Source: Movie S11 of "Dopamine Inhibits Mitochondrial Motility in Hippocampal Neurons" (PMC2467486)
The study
The authors culture rat hippocampal neurons (from E18 embryos, imaged at 17–21 days in vitro), label mitochondria with a lentivirus, and film them in axons before and after adding dopamine or drugs acting on D1 or D2 dopamine receptors.

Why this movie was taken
It is the pre-treatment recording of a before/after pair; the drug, SCH23390 (a D1 receptor antagonist, 55 µM), has not yet been added. Green is MitoEYFP, marking mitochondria. Single panel, widefield fluorescence, 63× objective. The paper images axon segments about 50–80 µm long, roughly 100–150 µm from the cell body. The blue lines are not explained; they probably bound the axon segment analysed. Which end faces the cell body is not stated. Frames are 30 s apart; the printed clock (h:min:s) runs from 00:00:00 to 01:43:22, although the caption says two hours. No scale bar.

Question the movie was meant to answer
Without drug, how do the mitochondria in this axon segment behave: which change position, how far, how fast and in which direction?

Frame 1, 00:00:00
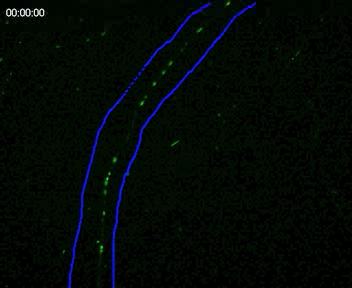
The axon keeps its mitochondria as separate short organelles, strung in single file along a process too thin for a wide network. From other work, kinesin-1, coupled through Miro and TRAK/Milton adaptors, carries them along microtubules away from the cell body and dynein carries them back, while anchors such as syntaphilin hold many in place, often near synapses, where they supply ATP and buffer calcium. Dopamine receptors could shift this balance: D1 classically raises cAMP and D2 lowers it, and either pathway might act on motors or anchors. This recording sets the baseline before SCH23390 blocks D1, so it can also include any effect of dopamine already in the culture.

At the start, roughly fifteen MitoEYFP-labelled mitochondria lie between the lines, mostly as compact dots or short rods. They are unevenly spaced: a row occupies the slanting stretch, a tight group and scattered dots occupy the straighter stretch, and between them a faint shaft lacks any bright mitochondrion. Labelled mitochondria outside the lines probably belong to other neurites.

One frame cannot separate parked from moving mitochondria. With the cell-body end unknown, later movement can be assigned a direction along the axon, but not called anterograde or retrograde.

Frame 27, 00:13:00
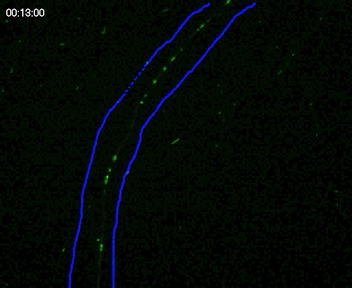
The axon is moving a minority of its mitochondria, in both directions, while most stay parked. Two small mitochondria in the straighter stretch, below the tight group, leave their starting sites within two minutes and head for the far pair. One passes it by 00:03:00 and leaves the segment. The other lingers just short of the pair through 00:04:00, passes it, and pauses again just beyond from 00:05:00 to 00:07:00, which may reflect brief motor disengagement. If the segment is 50-80 µm long, the first shifts average roughly 0.05-0.15 µm/s.

A third mitochondrion probably runs the other way. It lies in the previously empty shaft at 00:08:00 and 00:08:22, in the slanting row at 00:09:00 and above the upper rod at 00:10:22, averaging about 0.15-0.25 µm/s, so both motor directions appear to be in use. One cluster member shifts about 1 µm the same way as it passes. Another mitochondrion approaches along a thin process that meets the axon at the tight group, and lies beyond the group at 00:11:00.

The tight group, the distal pair and most of the slanting row keep their spacing, consistent with anchoring; their small common shift is field drift.

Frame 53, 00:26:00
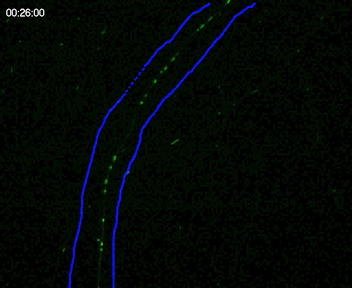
The axon moves mitochondria in stop-and-go steps, with long runs in both directions. The elongated member of the tight group had resolved into two bodies around 00:07:22. One now leaves: by 00:17:22 it lies just beyond the resident, and by 00:19:22 it has run about 4-6 µm into the gap (assuming a 50-80 µm segment) and nearly stops. A traveller parting from a resident therefore fits better than fission.

Two other travellers cross. One nears the upper rod at 00:18:00, enters the shaft at 00:20:00 and lies past the far pair at 00:23:00, averaging about 0.15-0.25 µm/s. The other lies past the far pair at 00:18:00, beside the stopped body at 00:19:22, in the shaft at 00:21:22 and at the upper rod by 00:25:22, averaging about 0.1-0.15 µm/s. A second reverse traveller lies beyond the far pair at 00:25:00 and just past the tight group at 00:26:00. Opposing motors probably drive the two directions on one stretch.

The mitochondrion added to the slanting row by 00:17:22 comes in sideways from a thin process crossing the axon, so it is probably that process's cargo. Most residents hold position.

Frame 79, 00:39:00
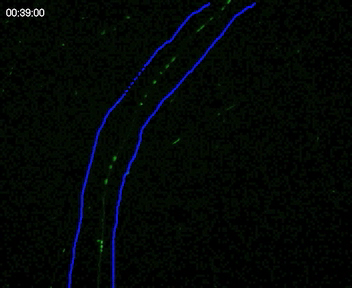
The axon's stop-and-go transport shows very different speeds along one stretch. The mitochondrion in the gap before the far pair is creeping. It edges toward the pair through 00:38:22 at only about 0.002-0.004 µm/s (assuming a 50-80 µm segment), while the tight group behind it stays put, so this is not field drift. By 00:39:00 the gap is empty and the pair has become three, so it probably covered the last stretch many times faster and stopped beside the residents. A weak or intermittent motor grip, or drag from a tether, could explain the creep.

Faster cargo passes it both ways. The reverse traveller beside the tight group moves to the group's upper edge at 00:26:22 and into the central cluster by 00:28:00. Another mitochondrion runs forward along almost the whole segment: beside the upper rod at 00:31:22, at the shaft's start at 00:33:22, beyond the tight group at 00:34:22, alongside the creeper at 00:35:00 and past the far pair at 00:36:00, averaging about 0.15-0.25 µm/s. It makes no long stop, so parked residents and the creeper do not block the track. A further mitochondrion probably enters from the thin process at the tight group at 00:35:00. Most slanting-row residents remain parked.

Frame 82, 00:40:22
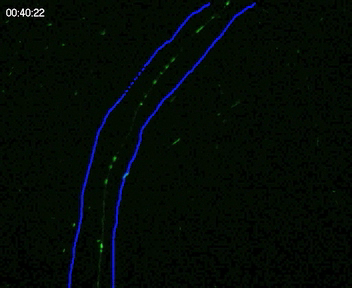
The axon's residents stay parked, while a neighbouring process appears to carry mitochondria across it at fast-transport speed. A rod-shaped mitochondrion beside the far end of the segment at 00:39:22 is followed by a similar rod between the lines, but off the axon shaft, at 00:40:00, and then by another on the opposite boundary. This is probably one organelle, averaging roughly 0.2–0.6 µm/s if the segment is 50–80 µm long. A second one appears to follow the same oblique path. These belong to the crossing neurite, so they should not count as axonal transport; they also show that 30 s sampling can miss fast cargo in the axon itself.

Inside the axon, the recent arrival beside the far pair closes on its neighbour: three separate dots become one elongated bright body plus a dot. This could be close docking or fusion, which the resolution cannot separate. The tight group holds its spacing, consistent with continued anchoring.

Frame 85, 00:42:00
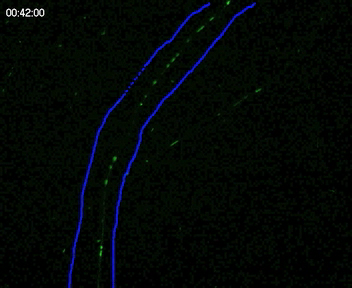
The crossing neurite supplies the clearest transport. Its leading rod continues from the boundary line, past a parked rod and a dim mitochondrion, without a visible stop. It averages roughly 0.25-0.4 µm/s through 00:42:00, assuming a 50-80 µm segment, near the most frequent speeds reported for mouse hippocampal axons, about 0.25-0.5 µm/s [PMC4865487]. A smaller mitochondrion follows the same path more slowly. This strengthens the two-neurite reading, and neither should count as axonal cargo.

In the axon, a mitochondrion becomes distinct above the slanting row's central cluster at 00:41:00 and creeps toward it at about 0.02-0.04 µm/s, with another behind it by 00:42:00. The small cluster member that had come in sideways leaves sideways too: from 00:41:00 it sits off the axon on the opposite side, along the same thin crossing process. It was probably that process's cargo paused at the crossing, not an axonal resident released by its tether.

The tight group stays anchored. Beside the far pair, the elongated body now resolves into two, so that contact was more likely docking than lasting fusion.

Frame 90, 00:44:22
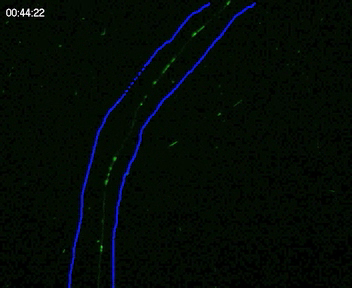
The axon sends a mitochondrion through its once-empty shaft on a clear, fast run. One lies near the lower end of the slanting row at 00:43:00, enters the shaft by 00:43:22, nears the tight group at 00:44:00, and that group has gained a member by 00:44:22. The steps are nearly equal, about 0.15-0.25 µm/s (assuming a 50-80 µm segment), suggesting sustained motor engagement; it is probably the body that had crept up to the central cluster, brightening it at 00:42:22 before departing. Another mitochondrion creeps from above into that cluster, making it longer. Beside the far pair, one body is gone by 00:43:00, so docking there is reversible. Near the upper end, separate bodies close into one bright rod; overlap and fusion cannot be separated.

In the crossing neurite, the leading rod exits at about 0.2-0.3 µm/s. The smaller follower pauses, then passes the parked rod and reaches the dim mitochondrion, so residents do not block traffic.

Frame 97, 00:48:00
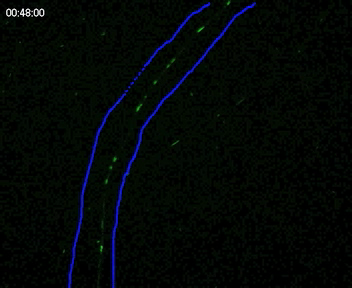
The axon keeps feeding mitochondria toward the far pair. The newcomer to the tight group has gone by 00:45:00, when two lie in the gap beyond, and by 00:45:22 one lies past the far pair. If these are one organelle, it kept running at about 0.2-0.4 µm/s (assuming a 50-80 µm segment). The other stays next to a faint resident in the gap until about 00:47:00, so its motor was probably disengaged or opposed by a tether.

Near the upper end, the merged rod loses its lower part by 00:47:00, favouring contact or overlap over lasting fusion. Two mitochondria emerge below the central cluster at 00:47:22, and by 00:48:00 the resident next to the shaft has a long bright companion. This is probably the pair travelling together, in a stop-and-go journey past residents that hold position.

Off the axon, the crossing neurite's follower moves beyond the dim mitochondrion at about 0.1 µm/s, then speeds up to 0.15-0.25 µm/s on its way out. The small mitochondrion that had crossed the axon earlier leaves its place beside it and appears outside the line at 00:48:00, probably continuing along its own thin process.

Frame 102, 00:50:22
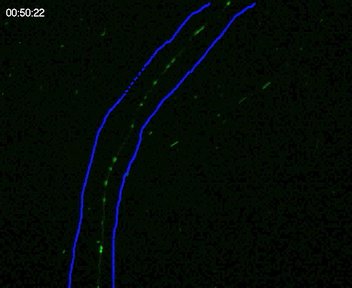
The axon carries two mitochondria past a resident that stays parked, then treats them differently. By 00:48:22 both companions lie inside the shaft, while the resident beside it is still in place as a single dot, back to its usual brightness. They therefore probably paused over it rather than being released from it. The rear one halts in the shaft through 00:50:22, while the leader seems to reach the tight group at about 0.15-0.2 µm/s (assuming a 50-80 µm segment). The group's first and then its second member brightens before a mitochondrion appears beyond, suggesting stepwise passage past residents. Because neighbours on one shaft behave differently, control is probably local to each organelle's motors or tethers. Two mitochondria lie beyond the far pair at 00:50:00. Neither is there at 00:50:22, when the pair is brighter, so one probably moved back toward it while the other left.

The crossing neurite carries a rod inward, toward its dim mitochondrion, opposite to the earlier leader. It covers about 0.15-0.25 µm/s, then slows. That process therefore supports both directions, like the axon.

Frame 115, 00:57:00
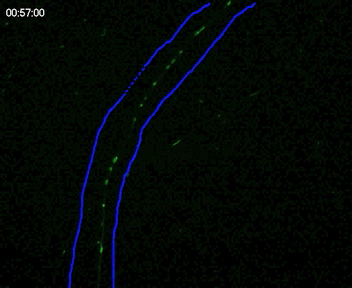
The axon now shows a clear, sustained reverse run. A small mitochondrion lies in the gap at 00:51:00, overlaps the tight group at 00:51:22, touches its upper edge at 00:52:00, crosses the shaft at 00:52:22 and reaches the central cluster by 00:53:30, at a steady 0.15-0.25 µm/s (assuming a 50-80 µm segment). By 00:54:00 a dot above the upper rod is probably the same organelle. The opposing motor evidently works well here. A second small mitochondrion leaves the far pair's side after 00:54:00 in the same direction, but passes a faint resident and slows from roughly 0.05-0.07 to 0.02-0.03 µm/s, short of the tight group. Weaker motor engagement or a tether could explain the difference.

Forward transport continues in the same axon. One mitochondrion lies in the shaft at 00:56:00 and probably joins the tight group by 00:57:00, lengthening its first member. Another is held above the central cluster at 00:57:00. Most residents hold position, so direction and stopping look locally controlled.

In the crossing neurite, a rod runs inward past parked organelles and beyond the axon by 00:55:00, averaging about 0.15-0.25 µm/s, retracing the earlier leader's route in reverse.

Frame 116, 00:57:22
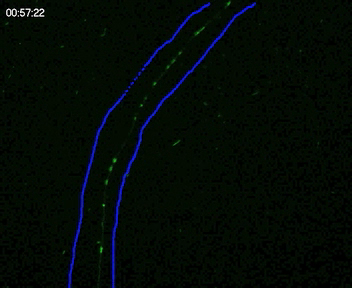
The axon's reverse-moving mitochondrion now pauses. It keeps almost the same place in the gap between the far pair and the tight group, continuing the slowdown already seen. Its motors have probably disengaged, or a tether or opposing motor is holding it, but one interval cannot distinguish a pause from a final stop.

The tight group's first member shortens from an elongated body to a compact one. The newcomer at its trailing tip has probably slid alongside or over the resident, a shift of under 1 µm (assuming a 50-80 µm segment), though overlap and fusion cannot be separated. The resident beside the shaft also loses its faint extension toward the group, but no mitochondrion has clearly left it. The shaft looks more continuous in this frame, probably from a focus or brightness change, so this is not new cargo.

The slanting row and far pair hold position, consistent with anchoring. Off the axon, one small mitochondrion shifts slightly farther away.

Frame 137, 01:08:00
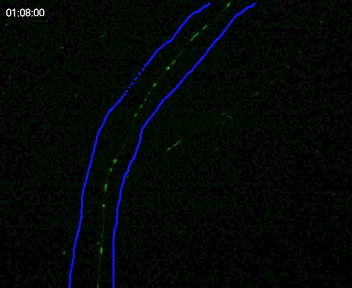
The axon's reverse-moving mitochondrion has now held its place in the gap for over ten minutes, probably through tethering or motor disengagement, while forward cargo keeps passing. The dot above the central cluster probably sets off: the cluster is brighter at 00:58:00, a body beside the shaft looks doubled at 00:59:00, and a mitochondrion enters the shaft at 00:59:22 and touches the tight group at 01:00:00. The group's third member is longer from 01:01:00 and stays so, consistent with lasting docking after a run averaging about 0.1-0.2 µm/s (assuming a 50-80 µm segment).

A second lies in the shaft at 01:03:00, beyond the group at 01:04:00, beside the former reverse-mover at 01:05:00 and nearer the far pair at 01:06:00. It ran at 0.2-0.3 µm/s, paused, then ran on, passing residents that stay in place. The faint resident in the gap creeps about 2-3 µm toward the far pair.

Upstream, the upper rod resolves into two by 01:01:00 and stays split, either by fission or by separation of touching organelles. The far pair stays parked. Off the axon, the crossing neurite's parked rod gains a small companion.

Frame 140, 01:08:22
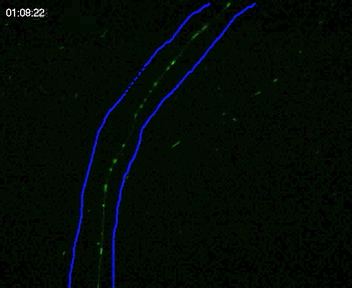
The axon launches another mitochondrion through its shaft toward the tight group. The resident beside the shaft brightens at 01:09:00, then is dim again at 01:09:22 (the printed time of this frame) when a mitochondrion lies in the shaft nearer the group. If cargo overlapping the resident departed, it covered this stretch at about 0.15-0.3 µm/s (assuming a 50-80 µm segment). That fits a brief stop followed by motor re-engagement, again toward the far pair. The tight group, the former reverse-mover and the far pair hold position, consistent with tethering. The upper pair's gap narrows again, so the earlier split was probably shifting contact rather than completed fission.

In the crossing neurite, the small companion leaves, apparently passes the parked rod and heads away from the axon in successive jumps, averaging about 0.2-0.35 µm/s. It reaches the stretch of a faint resident farther out by 01:09:22. This run is opposite to the last inward one, so that process still carries two-way traffic.

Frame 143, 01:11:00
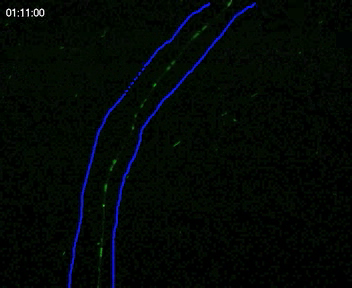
The axon now moves several mitochondria in quick succession, as if in a loose convoy past parked residents. The shaft cargo is gone by 01:10:00, when an extra mitochondrion sits just before the former reverse-mover. By 01:10:22 it lies just beyond, and by 01:11:00 the far pair's main body is longer. This is probably one organelle running, slowing to about 0.05-0.1 µm/s past the resident, then speeding up (assuming a 50-80 µm segment).

Behind it, a second crosses the shaft at 01:10:22 and probably joins the tight group, whose first two members now nearly touch. A third enters the shaft at 01:11:00. It may have come from the central cluster, brightening one lower-row resident on its way, at roughly 0.15-0.3 µm/s. Similar speeds suggest a shared motor type, while stationary residents remain tethered.

In the crossing neurite, the outward traveller has left its last stopping place by 01:10:00; its destination is unclear.

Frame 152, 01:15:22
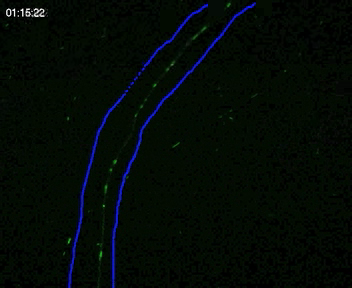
The axon passes its loose convoy through the segment while the parked residents stay in place. By 01:11:22 the leader lies beyond the far pair. At 01:12:00 two more flank the former reverse-mover, one just short of it and one just beyond. The near one is probably the third mitochondrion, just out of the shaft at roughly 0.3-0.5 µm/s (assuming a 50-80 µm segment). One is still in the gap at 01:12:22, and one lies beyond the far pair at 01:13:00, so the convoy moves on past the pair. Repeated runs past the same residents support local tethering rather than blocked tracks.

A rod then comes in from the thin process that meets the axon at the tight group. It lies outside the line at 01:13:22, at the group's edge at 01:14:00, beside the third member at 01:14:22 and in the gap at 01:15:00; by 01:15:22 the far pair is longer. The axon is therefore probably fed from a branch or a process running alongside it, which these images cannot distinguish. Near the upper end, the paired rods again become nearly continuous, consistent with reversible contact.

Outside the axon, a rod enters beside the far end, where the crossing neurite's earlier leader appeared, and advances at about 0.15-0.3 µm/s by 01:15:22.

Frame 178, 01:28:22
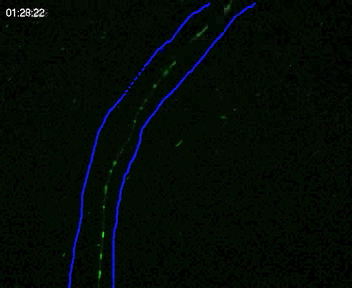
The axon now carries a long mitochondrion from the far end toward the upper rod along most of the segment. An unusually long, bright body, about 2-3 µm (assuming a 50-80 µm segment), overlaps the far pair at 01:20:00, the start of the tight group at 01:22:00 and the central cluster at 01:24:00, while the residents behind it reappear unchanged. Its average is roughly 0.13-0.21 µm/s, probably reflecting sustained engagement of one motor type. It lies above the cluster at 01:24:22 and probably reached the upper rod by 01:25:00, though compression smears that stretch.

Another elongated mitochondrion enters at the far end at 01:21:00, slows, and then creeps just beyond the far pair, probably against a tether. From beside it a compact bright mitochondrion emerges by 01:27:22, reaches the pair at 01:28:00 and lies in the gap at 01:28:22, so this one is also reverse-moving, at about 0.1 µm/s.

In the crossing neurite, the entering rod runs outward past the axon and the outer parking site, which brightens at 01:17:22, and keeps going at about 0.2-0.35 µm/s on average. A smaller mitochondrion repeats the route, passing that site at 01:24:00. Both directions of travel persist across neighbouring neurites.

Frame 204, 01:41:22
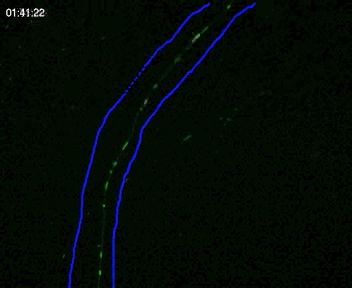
The axon now sends successive mitochondria toward the upper rod. The reverse-moving body leaves the gap as the tight group's third member brightens at 01:30:22. It lies low in the slanting row at 01:33:00, averaging about 0.1-0.15 µm/s (assuming a 50-80 µm segment), slows to 0.02-0.03 µm/s past the central cluster and probably reaches the upper rod by 01:41:22. A smaller, faster one probably follows it, beside the far pair at 01:33:22, overlapping the tight group at 01:34:00 and in the shaft at 01:34:22. Another bright body repeats the route from the gap (01:37:00) to the lower row (01:41:22). Sustained engagement of the opposing motor would explain these runs.

An elongated mitochondrion beside the shaft creeps forward after 01:37:00, then lies well inside the shaft by 01:41:22. The last reverse traveller passes it in the shaft at about 01:40:22, so both directions operate together.

The central cluster's long-held site empties, leaving a dim body nearer the upper end. Its tethering was therefore reversible, perhaps released or displaced as the traveller passed. The tight group and far pair hold position.

Off the axon, the crossing neurite's parked rod shifts outward by about 2-3 µm.

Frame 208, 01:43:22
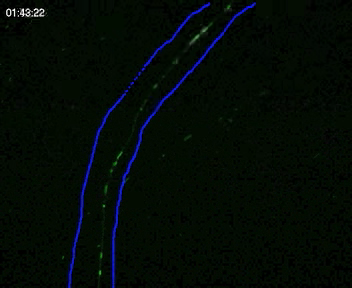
The axon ends its baseline with traffic running both ways at very different speeds. The second bright reverse traveller, in the lower slanting row at 01:41:22, reaches the stretch near the dim body above the central cluster by 01:42:00, slows past it, and has probably reached the upper rod by 01:43:22, when that rod is longer. It averages about 0.1-0.2 µm/s (assuming a 50-80 µm segment), peaking near 0.2-0.3, so the opposing motor probably stays engaged and slows beside a resident. Docking and fusion at the rod cannot be separated.

The elongated mitochondrion in the shaft creeps forward about 1.5-3 µm, slowing as it nears the tight group's first member. The group's third member edges the same way by under about 1 µm, while its neighbours and the far pair stay anchored.

Before SCH23390, then, most mitochondria are parked, reversibly, and a minority move in stop-and-go runs in both directions. Long runs toward the upper rod were present early as well as late, while the balance leaned toward the far pair around 00:31:00-01:15:00 and toward the upper rod after about 01:20:00. Such swings occur without drug, so a before/after comparison must allow for them.

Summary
The axon keeps most of its mitochondria parked while a minority move in stop-and-go runs in both directions throughout. In other neurons, kinesin-1 and dynein drive such runs along microtubules, and anchors such as syntaphilin oppose them [PMC4930613]; none was labelled here. Roughly ten runs head toward the far pair, including nearly full-length ones at 00:18:00-00:23:00 and 00:31:22-00:36:00, a run through the shaft at 00:43:00-00:44:22 and a loose convoy at 01:09:00-01:13:00. About seven long runs head toward the upper rod: probably at 00:08:00-00:10:22, then at 00:18:00-00:26:00, 00:25:00-00:28:22 and 00:50:22-00:53:30, and three with bright bodies after 01:20:00. Opposite travellers pass each other in the same stretch near 00:21:22 and again at 01:40:22. One small reverse-mover stops in the gap by 00:57:00 and stays parked. Most residents beside the shaft, in the tight group and in the far pair persist; the central cluster's site empties late. Some cargo enters from a thin process meeting the axon at the tight group, and two other processes cross it, one with its own two-way traffic.

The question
The movie answers partly. Most mitochondria hold position, as 00:00:00, 00:40:22 and 01:11:00 show. Movers shift from under 1 µm to nearly the whole segment. Runs average about 0.1-0.3 µm/s, with single steps up to about 0.5, and one organelle creeps at 0.002-0.004 µm/s before 00:39:00; these values assume a 50-80 µm segment. Both directions are used throughout: roughly balanced in the first half hour, leaning toward the far pair until about 01:15:00, then toward the upper rod. Without the cell-body end, neither direction can be called anterograde or retrograde. Sampling every 30 s and crowding leave many identities uncertain, and late compression blurs events at the upper rod. As the pre-drug half, this movie cannot show a D1 effect.

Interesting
1. Late travellers toward the upper rod are longer and brighter than earlier cargo: one is about 2-3 µm, whereas earlier travellers in both directions are under 1 µm. A late forward creeper is long too, so size goes with time more than with direction. Fusion upstream or stress from prolonged illumination could do this. The lengths are fairly certain, the cause is not. Test: photoactivate single mitochondria, locate the cell body, and repeat at lower light dose.

2. Travellers repeatedly stop or slow beside the same residents, especially the tight group and central cluster, yet others pass without a long stop. These may be shared docking sites, perhaps presynaptic. Moderately sure, since overlap hides some passages. Test: co-image a synaptic marker and calcium, then deplete syntaphilin.

3. Neighbours on one shaft behave differently: one creeps while others pass it in both directions (00:19:22-00:39:00), and two that travel together part in the shaft (00:48:22-00:50:22). Control is probably local to each organelle's motors or tethers. Fairly sure of the behaviour, less of the mechanism. Test: film faster with labelled Miro, TRAK and syntaphilin.

